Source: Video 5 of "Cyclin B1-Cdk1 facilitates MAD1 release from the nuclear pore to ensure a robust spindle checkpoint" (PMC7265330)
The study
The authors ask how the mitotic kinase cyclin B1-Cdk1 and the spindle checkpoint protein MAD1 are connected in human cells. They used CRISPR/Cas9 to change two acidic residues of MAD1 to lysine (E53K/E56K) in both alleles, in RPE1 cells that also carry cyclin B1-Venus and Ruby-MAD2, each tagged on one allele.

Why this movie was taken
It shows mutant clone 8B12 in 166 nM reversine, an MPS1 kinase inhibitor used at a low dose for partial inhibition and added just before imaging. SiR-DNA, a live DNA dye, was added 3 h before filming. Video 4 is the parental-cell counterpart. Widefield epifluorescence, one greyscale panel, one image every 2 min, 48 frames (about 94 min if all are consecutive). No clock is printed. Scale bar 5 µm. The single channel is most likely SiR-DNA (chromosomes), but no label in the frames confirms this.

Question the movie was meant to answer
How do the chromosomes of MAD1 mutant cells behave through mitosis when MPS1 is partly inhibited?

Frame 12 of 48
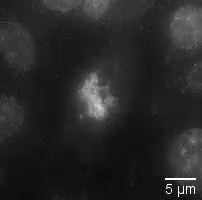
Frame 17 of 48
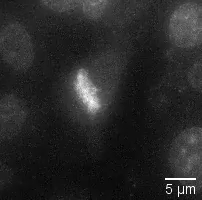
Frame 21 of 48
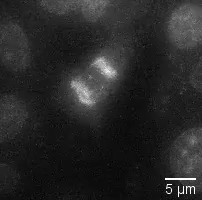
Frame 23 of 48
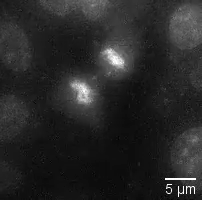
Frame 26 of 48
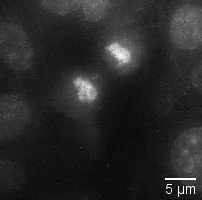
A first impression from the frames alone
Anaphase is almost one-sided: one chromatid set stays where the plate was and the other does nearly all the travelling. Frames: between frames 19 and 21 the bent (lower-left) set shifts by only about 0.5 µm from the plate position, while the bar-like set moves about 5 µm. By frame 25 the bent set is still near the old plate site. Neighbouring nuclei do not show a matching shift, so stage drift is unlikely. In frames 17-19 the faint cytoplasmic haze extends mainly to the side toward which the moving set goes, so the plate was probably off-centre. Known: in human cells an off-centre metaphase spindle can be corrected in anaphase by cortical dynein pulling and asymmetric cortical expansion. Inference: the whole spindle was recentred while it elongated. The notes report only the growing distance between sets. Whether reversine or the MAD1 mutation contributes to the off-centre plate is unknown.

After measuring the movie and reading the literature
One chromosome set stays while its sister travels
In one dividing human cell, one set of chromosomes stayed within about 1 µm of the middle plate while the other moved about 8 µm and the faint cell haze lengthened on that side only; this looks like the known re-centring of an off-centre division, but the cause was not tested.

The movement is real, in one cell. The plate sits still for two frames; then almost all the travel is by the upper-right set. After two minutes the lower-left set has moved at most 0.8 µm and the upper-right about 2.7 µm; by frame 25, about 0 and 7.8-7.95 µm. Neighbouring nuclei move half a micrometre or less and not together, no frame is repeated or jumped, and both sets keep similar signal.

The tests that would prove spindle recentring, labelled poles and a membrane outline, do not exist for this film, so the cause is untested. The case rests on faint dye haze. Before anaphase the haze ends about 5.3 µm from the plate on the lower left and 7.5 µm on the upper right. The far upper-right haze is not plate glow: it has its own edge at 7-8 µm, where haze in the same-dye parental cell is already gone. During anaphase the lower-left limit stays and the upper-right limit advances about 5 µm; from frame 23 the dark cleft lies midway between the sets. I read this as a modestly off-centre spindle carried toward the roomier side as the cell lengthens there.

Several measurements do not fit neatly. The starting offset, about 1.2 µm, is far smaller than the 4 µm midpoint shift. The upper-right end finally extends 1.2-1.9 µm further beyond its chromosomes than the lower-left end, and its nucleus measures larger, though on a brighter background. Equal daughters are therefore not established, and a plate displaced inside the spindle, known to follow MPS1 inhibition in cells with unequal centrioles, stays open. So does passive refilling of a retained cell process.

It does not repeat. The parental cell of Video 4 separates evenly (2.9 and 3.1 µm). In the mutant of Video 7 the chromosomes look somewhat unequal, but its poles move apart about a nearly fixed centre, so lagging kinetochores are the likelier reason. That is 1 of 3 cells, and 1 of 2 mutants: nothing can be said about genotype or drug.

The source paper scores lagging chromosomes and timing and does not mention spindle position. Anaphase recentring is established: control and Kif18b-knockout HeLa spindles do it with proper markers, after earlier work I could not open. A clear but ordinary example, not a new finding.

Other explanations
1. One-sided lengthening or respreading alone: LL end held, cell refills a retained UR process, spindle carried along passively. For: fixed LL margin, UR haze tapering up-right before anaphase, shift larger than the offset. Against: nothing decisive; cannot be separated from the best reading without poles and membrane. ~25%.
2. Plate off-centre within the spindle, near the LL pole, with unequal anaphase A; MPS1 inhibition can prevent plate centring (PMC4536468). For: low MPS1 activity; daughter equality is not proven here. Against: cleft midway between the sets; a 4 µm midpoint shift would need very unequal half-spindles (inference). Poles unseen. ~15%.
3. Tilt of the spindle: shortens both displacements in projection; one set should blur. ~3%.
4. Drift, splice, focus: rejected. ~1%.
Genotype or drug effect is a separate question: reversine alone did not do it in the one parental cell (Video 4), and the second mutant cell (Video 7) does not show spindle recentring. From chromosomes its midpoint shifts 0.75-1.5 µm in frames 10-13 (frame-8 plate) or 1.4-2.1 µm (frame-7 plate), but MAD2-labelled poles are at (60,142)/(148,201) px in frame 8, (63,130)/(156,212) in frame 10 and (55,116)/(160,223) in frame 12, so the pole midpoint moves only ~0.1-0.4 µm along the axis (51 px = 5 µm). The imbalance there is most likely lagging kinetochores. Pole picking in frame 11 is ambiguous (up to ~1 µm).

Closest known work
Nearest opened: PMC6028548 (McHugh 2018; passages read; Fig. 2 legend). Control and Kif18b-knockout HeLa spindles, with SiR-tubulin and CellMask, lose their displacement from the cell centre during anaphase. Same: correction of off-centre position in anaphase. Differs: HeLa, poles and membrane labelled, many cells.
PMC4536468 (Tan 2015; passages read): plate off-centre within the spindle; MPS1 inhibition before centring gives unequal daughters. Same: MPS1 inhibition, plate position. Differs: 2:1 centrioles, HeLa.
PMC4177044 (Kiyomitsu & Cheeseman 2013): tried, not in the open collection; known here only through the two papers above, which cite it for dynein-dependent cortical force and membrane elongation correcting spindle position in anaphase.
PMC6597755: search result only; retraction fibres and spindle off-centring.
What is left as new: only that one MAD1-mutant RPE1 cell in reversine looks like this.

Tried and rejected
Drift, splice, focus: rejected. Plate blur as source of the UR haze: rejected against Video 4. 'Returns to where the nucleus was': chromatin congressed 3.7 µm toward LL from the frame-1 nuclear centre and the anaphase midpoint comes back about that far, but symmetric Video 4 also congressed 1.3-3.7 µm along its axis with no return, so not an explanation. Metaphase plate drift was mostly sideways. My earlier reading of Video 7 as a mild repeat: withdrawn after tracking its poles. My earlier statement that the daughters look similar in size: withdrawn as unproven. Video 6 clusters split the plate lengthwise and the film ends at the first anaphase frame; Video 3 has no chromosome channel; Video 9 showed no anaphase in the frames viewed.

